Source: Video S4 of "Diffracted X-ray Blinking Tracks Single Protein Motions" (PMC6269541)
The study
The authors develop diffracted X-ray blinking (DXB), which records monochromatic X-ray diffraction from gold nanocrystals attached to protein molecules and analyses the intensity of each detector pixel over time by autocorrelation. There are no cells: purified recombinant, His-tagged acetylcholine-binding protein (AChBP) is immobilised on a polyimide film and labelled with gold nanocrystals (40-80 nm).

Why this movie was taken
It shows the raw data from a laboratory source (copper anode) and a Pilatus 100K photon-counting detector. The label says acetylcholine (ACh) is present; the paper uses 0.1 mM and compares with ACh-free buffer. The grey panel is a detector image, not a microscope view: brighter means more X-ray photons. A dotted arc, shown in only some frames, marks the Au(111) diffraction position. Title, labels and the inset drawing are added graphics. A frame counter is printed, but no clock or scale bar. The paper recorded at 1 and 0.1 s per frame; which was used here, and the playback speed, are not stated.

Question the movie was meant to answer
How does the diffracted intensity along the Au(111) line behave over time when ACh is present?

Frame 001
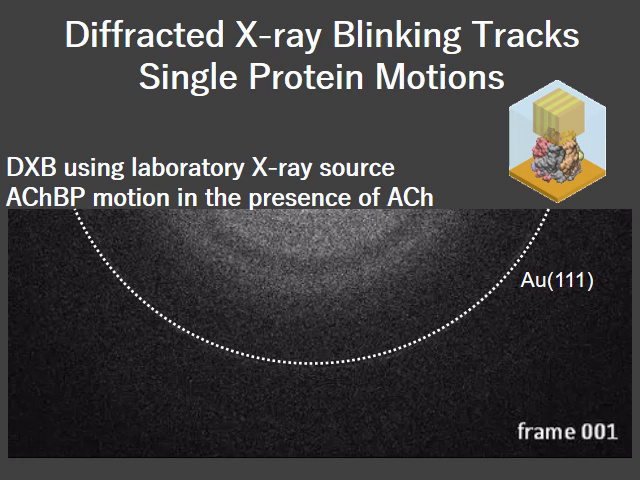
The system is a layer of acetylcholine-binding proteins, labelled with gold nanocrystals that report their motion. AChBP is a soluble homopentamer known from molluscs, related to the extracellular ligand-binding domain of nicotinic receptors but lacking the membrane channel. In structural work on the family, agonists sit in pockets between neighbouring subunits and the C-loop closes over them. Here the protein is held on polyimide, as the inset sketches, and thermal motion of the protein should tilt and rotate the attached crystal. With one X-ray wavelength, a crystal diffracts onto the Au(111) arc only while its lattice planes meet the Bragg condition, so rotation makes its spot blink; faster intensity decorrelation would mean faster crystal motion.

ACh is labelled as already present, so the movie should sample ongoing fluctuations with ligand rather than the moment of binding. The gold is already diffracting in this first frame: a very faint arc lies just outside the lowest dots, because the guide runs slightly inside the true reflection there and crosses over it on the flanks. Most photons lie further in, in a diffuse halo with faint bands that probably comes from buffer and film. No single crystal stands out, and a single exposure cannot show motion, so the protein's dynamics remain unread.

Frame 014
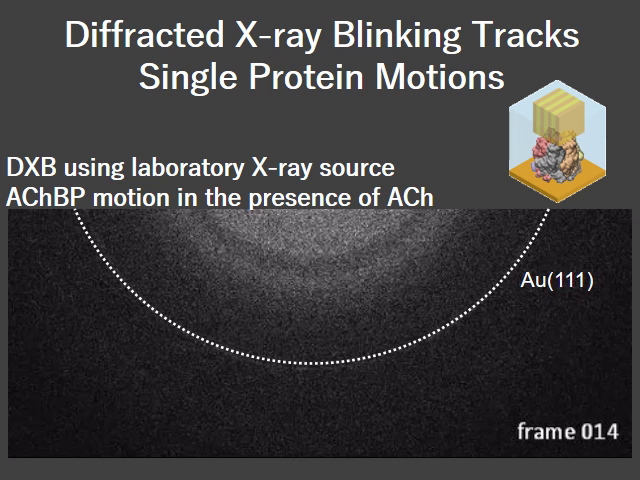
The gold-labelled AChBP layer diffracts without a net change over these 13 counts, about 1.3 s or 13 s depending on which exposure was used. The faint Au(111) arc just outside the lowest dots is present throughout, wavering only within the grain, and the diffuse halo keeps its extent and bands. That steadiness argues against any large change in the beam, in the bulk sample or in the amount of gold diffracting, but it says little about the protein.

The absence of visible blinking does not mean that AChBP is still. Each nanocrystal probably returns few photons from this source, the dots cover the arc where they cross it on the flanks, and tilting faster than one exposure would be averaged within it. Slower wobble of the tethered protein could still be present as small correlated fluctuations in single pixels, which autocorrelation can pick up and the eye cannot.

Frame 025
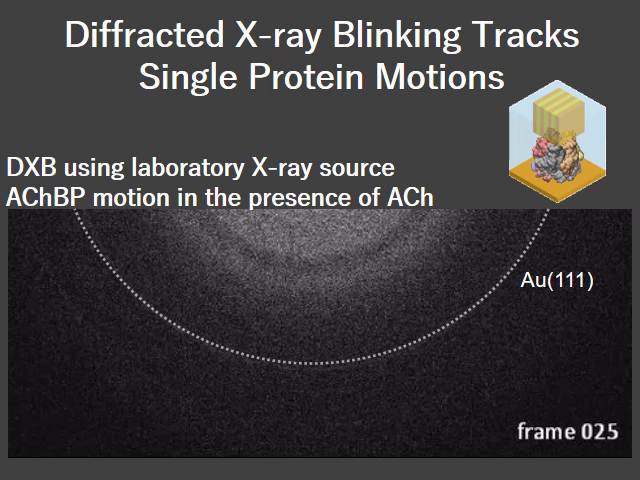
The gold-labelled AChBP layer keeps diffracting unchanged over 11 more counts. The only clear trend is the dotted guide dimming, which is the annotation fading out and not gold crystals leaving the Bragg condition; the faint true arc beside its lowest dots holds its strength, and so do the inner halo and its bands.

A steady summed arc is what a population at equilibrium could give. If many tethered AChBP molecules tilt independently, some crystals should rotate into the Bragg condition as others leave, so the average ring intensity would stay level while individual pixels fluctuate. Crystals that hardly move would give the same steady sum, so only the pixel-by-pixel record can separate the two. ACh probably also binds and leaves its pockets repeatedly, with no synchronised step for the whole layer to show. In an earlier tracking study, 0.1 mM ACh enhanced the tilting and twisting of gold on AChBP (PMC4165275); these frames cannot show whether that happens here, because that needs pixel autocorrelations and the ACh-free comparison.

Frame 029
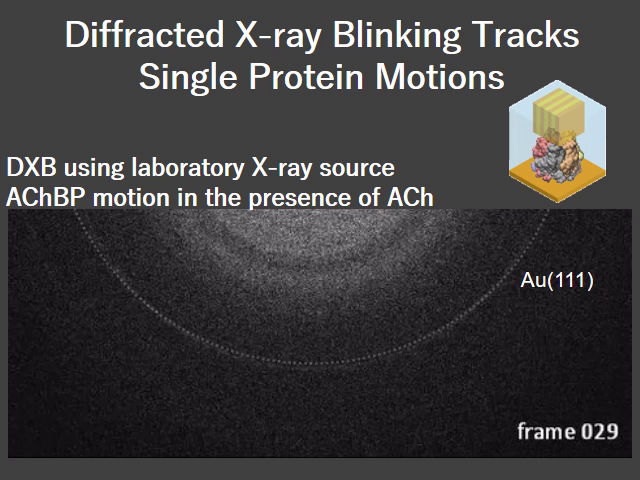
The gold-labelled AChBP layer again shows no net change over these four counts, about 0.4 s or 4 s. As the guide fades, the faint Au(111) arc beside its lowest dots becomes easier to see at the same strength as before; no single reflection blinks above the grain, and the inner halo holds steady.

The exposure time also limits which protein motions could appear. In simulations of a related muscle-type receptor site, loop C settles over the agonist within about 200 ns (PMC11655062), but in AChBP simulations the closed and open loops did not readily interconvert in 150 ns (PMC3923797), so a full cycle may be slower. Steps much faster than an exposure would be averaged within one frame. What could persist between frames is slower reorientation of the crystal, probably combining slow changes in the pentamer with flexing at its His-tag anchor and at the gold attachment. Even a measured decorrelation would therefore report the motion of the whole protein-crystal assembly, and assigning it to ACh binding would still need the ACh-free control.

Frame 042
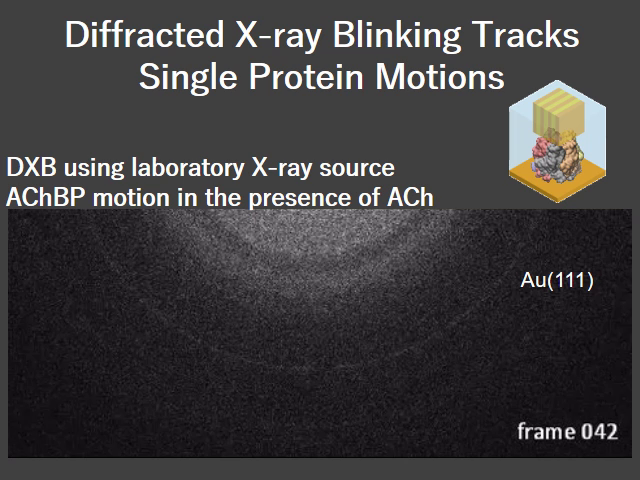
The gold-labelled AChBP layer now shows its whole signal: with the dotted guide gone, a faint, thin, broken arc runs along its lowest part and up both flanks at the Au(111) position. It lies close to where the dots ran but on a slightly different circle, so it is real gold diffraction and not a trace of the guide; its lowest part was already there beside the dots.

The arc persists through these 13 counts (about 1.3 or 13 s), so some crystals satisfy the Bragg condition throughout, at many azimuths around the beam. Its brighter stretches differ between single exposures by no more than the photon grain. When the exposures are averaged, however, a few points, one of them on the flank away from the label, stand above the rest of the arc, while the background beside it averages smooth. Those points probably mark crystals, or small groups of them, that hold their orientation over this time, so at least part of the gold is restrained. Whether other crystals blink, and whether ACh alters that motion, remains unresolved by eye.

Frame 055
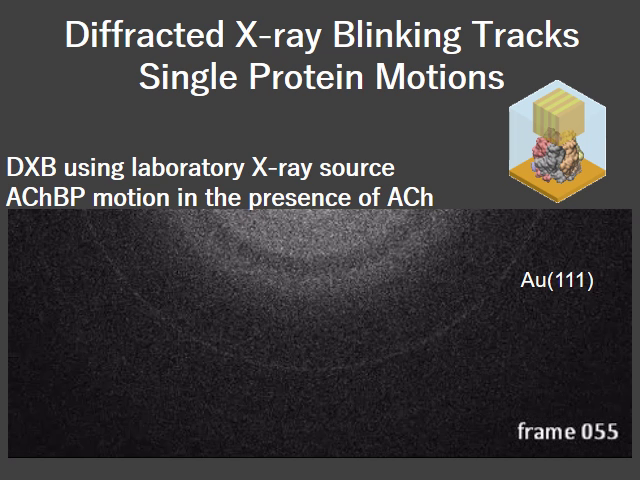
The gold-labelled AChBP layer keeps diffracting without a net change over these 13 counts. The faint Au(111) arc stays at the same radius and can be followed from its lowest part well up both flanks, so crystals in many orientations contribute. The fixed radius reflects gold's lattice spacing, and protein motion should not alter it; averaging exposures also brings out a second, weaker ring whose radius is 1.24 times larger, as expected for Au(200). When a protein tilts its crystal, the reflection should instead enter or leave the Bragg condition, or slide along the arc, and either would make a pixel blink.

The stretches that look brighter shift between single exposures no more than the photon grain. In the average over these counts, though, the arc is again uneven, and many of the brighter points lie where they lay in the previous interval. If every crystal had reoriented freely meanwhile, this pattern should have been redrawn, so a sizeable part of the gold probably turned very little. The arc also shows no progressive fading, which gives no sign of large-scale gold loss. Whether ACh changes the motion remains unresolved.

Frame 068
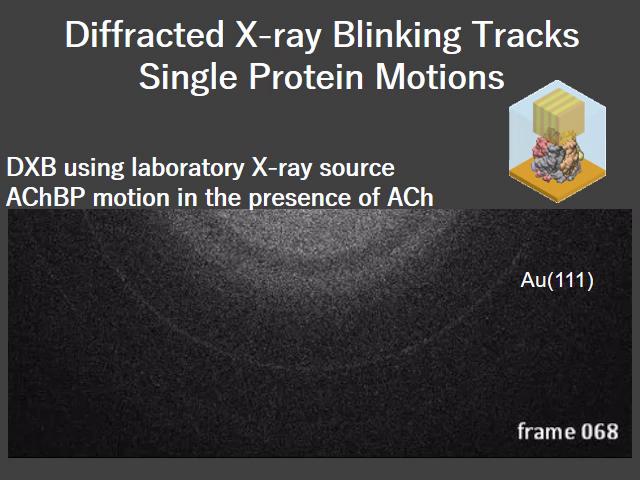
The gold-labelled AChBP layer goes on diffracting with no lasting change over these 13 counts: the Au(111) arc keeps its radius and shows no trend in brightness. The flank nearest the label is about a quarter weaker than its average at count 059 and is back by 063, but equally low values come and go in single exposures at other times, so this is most likely photon noise. Averaged over the interval, the brighter points again fall where they did before, including the one on the flank away from the label, so the crystals behind them have kept their orientation.

The ligand is probably also at steady state. In solution, AChBP binds the agonist nicotine with a dissociation constant near or below 2 µM (PMC9435674); if ACh binds even ten times more weakly, the paper's 0.1 mM should still fill most pockets, with brief vacancies as molecules exchange. Each pentamer has five such pockets, so one exchange need not alter the whole assembly's motion. Any ACh effect would then be a shift in average motion, readable from pixel decay rates against the ACh-free control but not from this steady arc.

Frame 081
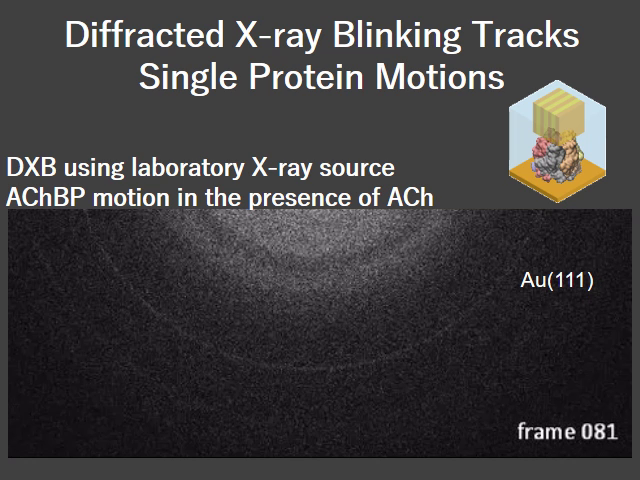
The gold-labelled AChBP layer diffracts on with no lasting change over these 13 counts. The Au(111) arc holds its radius, and the stretches that stand out in single exposures come and go within the grain. No blinking crystal can be picked out by eye, and there is no sign of collective reorientation or progressive loss. The averaged arc still carries its earlier uneven pattern, with the point on the flank away from the label the clearest.

That persistence bears on how the crystals are held. A free 40-80 nm particle in water should lose its orientation in roughly a tenth of a millisecond, so a loose crystal would tumble many times within one exposure and could leave no lasting bright point. The crystals behind the fixed points must therefore be restrained, by AChBP and its attachments, by several proteins at once, or by direct contact with the film. The steady pattern cannot separate these cases, nor show whether ACh loosens or stiffens the protein. Crystals that wobble quickly could still be present, hidden in the smooth part of the arc.

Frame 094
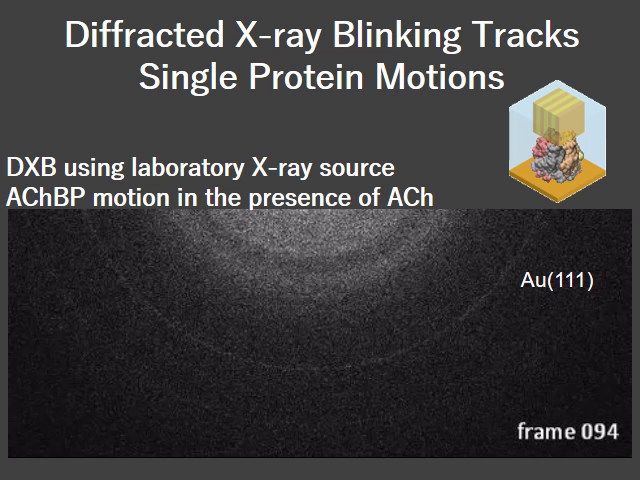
The gold-labelled AChBP layer keeps diffracting with no lasting change over these 13 counts. The Au(111) arc holds its radius and is as strong at 094 as at 081, though different stretches catch the eye, so there is no sign that crystals have detached or turned together. No single reflection can be seen to blink, and the averaged pattern of brighter points still matches the earlier intervals.

What the steadiness adds is that the layer looks stationary: the interval averages of the arc agree to within a few per cent since the guide vanished. Autocorrelation relies on this: if AChBP were unfolding in the beam or shedding its gold, slow drift could be mistaken for slow protein motion. X-rays do generate radicals in water that can damage protein, but mild damage could stiffen or loosen the tethers without dimming the arc, so it is not excluded. Whether ACh alters the motion still cannot be read here.

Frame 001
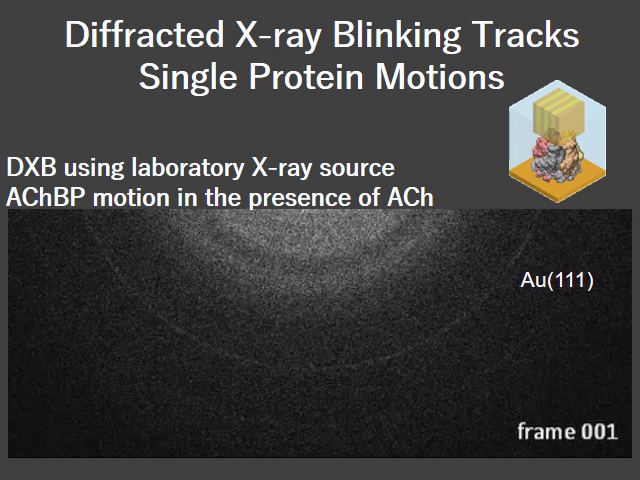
The gold-labelled AChBP layer diffracts steadily up to count 100, and then the counter returns to 001. This last frame repeats the very first exposure, grain for grain, now without the dotted guide, so the jump is a replay and not a response of the protein.

The replay shows the first exposure unobstructed: the faint Au(111) arc is already present at 001, along its lowest part and up both flanks. It also lets the start be compared with the end. The arc has the same radius at 001 and 100, and their strengths differ by less than a tenth, which is within the usual scatter, so the layer shows no obvious gold loss or collective turning over about 10 or 100 s. The brighter points along the averaged arc have also stayed in place since the guide vanished, so a good part of the gold hardly reoriented. AChBP could still be tilting other crystals individually; the matching endpoints cannot reveal that motion or any effect of ACh on it.

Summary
AChBP pentamers are tethered to the film and labelled with gold nanocrystals, so protein motion should tilt the crystals into and out of the Bragg condition and make detector pixels blink. ACh is labelled as present throughout; at the paper's 0.1 mM most pockets are probably occupied, with molecules still exchanging, so the movie shows no moment of binding.

The gold diffracts from the first exposure. Until about count 029 the dotted guide hides part of the faint Au(111) arc, but its lowest part shows just outside the dots. To count 100 the arc keeps its radius and its summed strength varies only as photon noise would, with no trend. The counter then returns to 001, a replay of the first exposure without the guide. The layer therefore kept diffracting over 100 counts, about 10 or 100 s depending on exposure, with no visible gold loss or collective turning. Averaged exposures show that the arc is uneven and that its brighter points stay in place from 031 to 100, so part of the gold barely reoriented.

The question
The movie answers this partly. With ACh present, the summed Au(111) intensity is weak and steady; stretches such as the flank near the label dip and recover (around 056-059, for example) within noise. Along the arc, brightness varies by about 16% from place to place, and this pattern repeats between the first and second half of counts 031-100, whereas the background beside it shows none. If the crystals behind it do reorient, they probably need more than about 100 counts to do so. This is not what free exchange of all crystals would give. A second, quickly moving fraction could still be hidden in the smooth part of the arc, so protein-driven blinking is neither demonstrated nor excluded. The movie cannot give a decay rate or show whether ACh speeds or slows the protein; that needs raw pixel autocorrelations and the ACh-free recording.

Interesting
First, the arc is almost equally strong from its lowest part up both flanks, and averaging reveals a weaker Au(200) ring, so the crystals lie in many orientations. I am confident of this. It could mean that gold attaches to AChBP at varied angles, which would mix different protein motions. Mapping intensity around the full ring while rocking the sample would test for preferred orientations.

Second, the fixed bright points mean that some crystals are firmly restrained. I am fairly confident, since loose crystals would tumble within an exposure. They may touch the film, be held by several proteins at once, or sit on stiff AChBP; which one is a guess. The paper's companion synchrotron recording of gold on polyimide, with no AChBP named in its label, also shows spots that stay put, yet its pattern slowly loses part of its memory, so the same comparison can detect slow reorientation. Gold fixed directly to the film and chemically cross-linked AChBP would show how immobile pixels behave here; a competitive antagonist could then test whether the mobile fraction depends on the ligand. In an earlier tracking study, ACh enhanced AChBP's tilting and twisting and α-bungarotoxin restricted them (PMC4165275).

Third, the arc is as strong at the end as at the start, probably because most gold stays attached. I am moderately sure about large losses, but mild radiation damage to AChBP remains possible. Comparing early and late decay rates at several doses, then testing ligand binding afterwards, would check this.

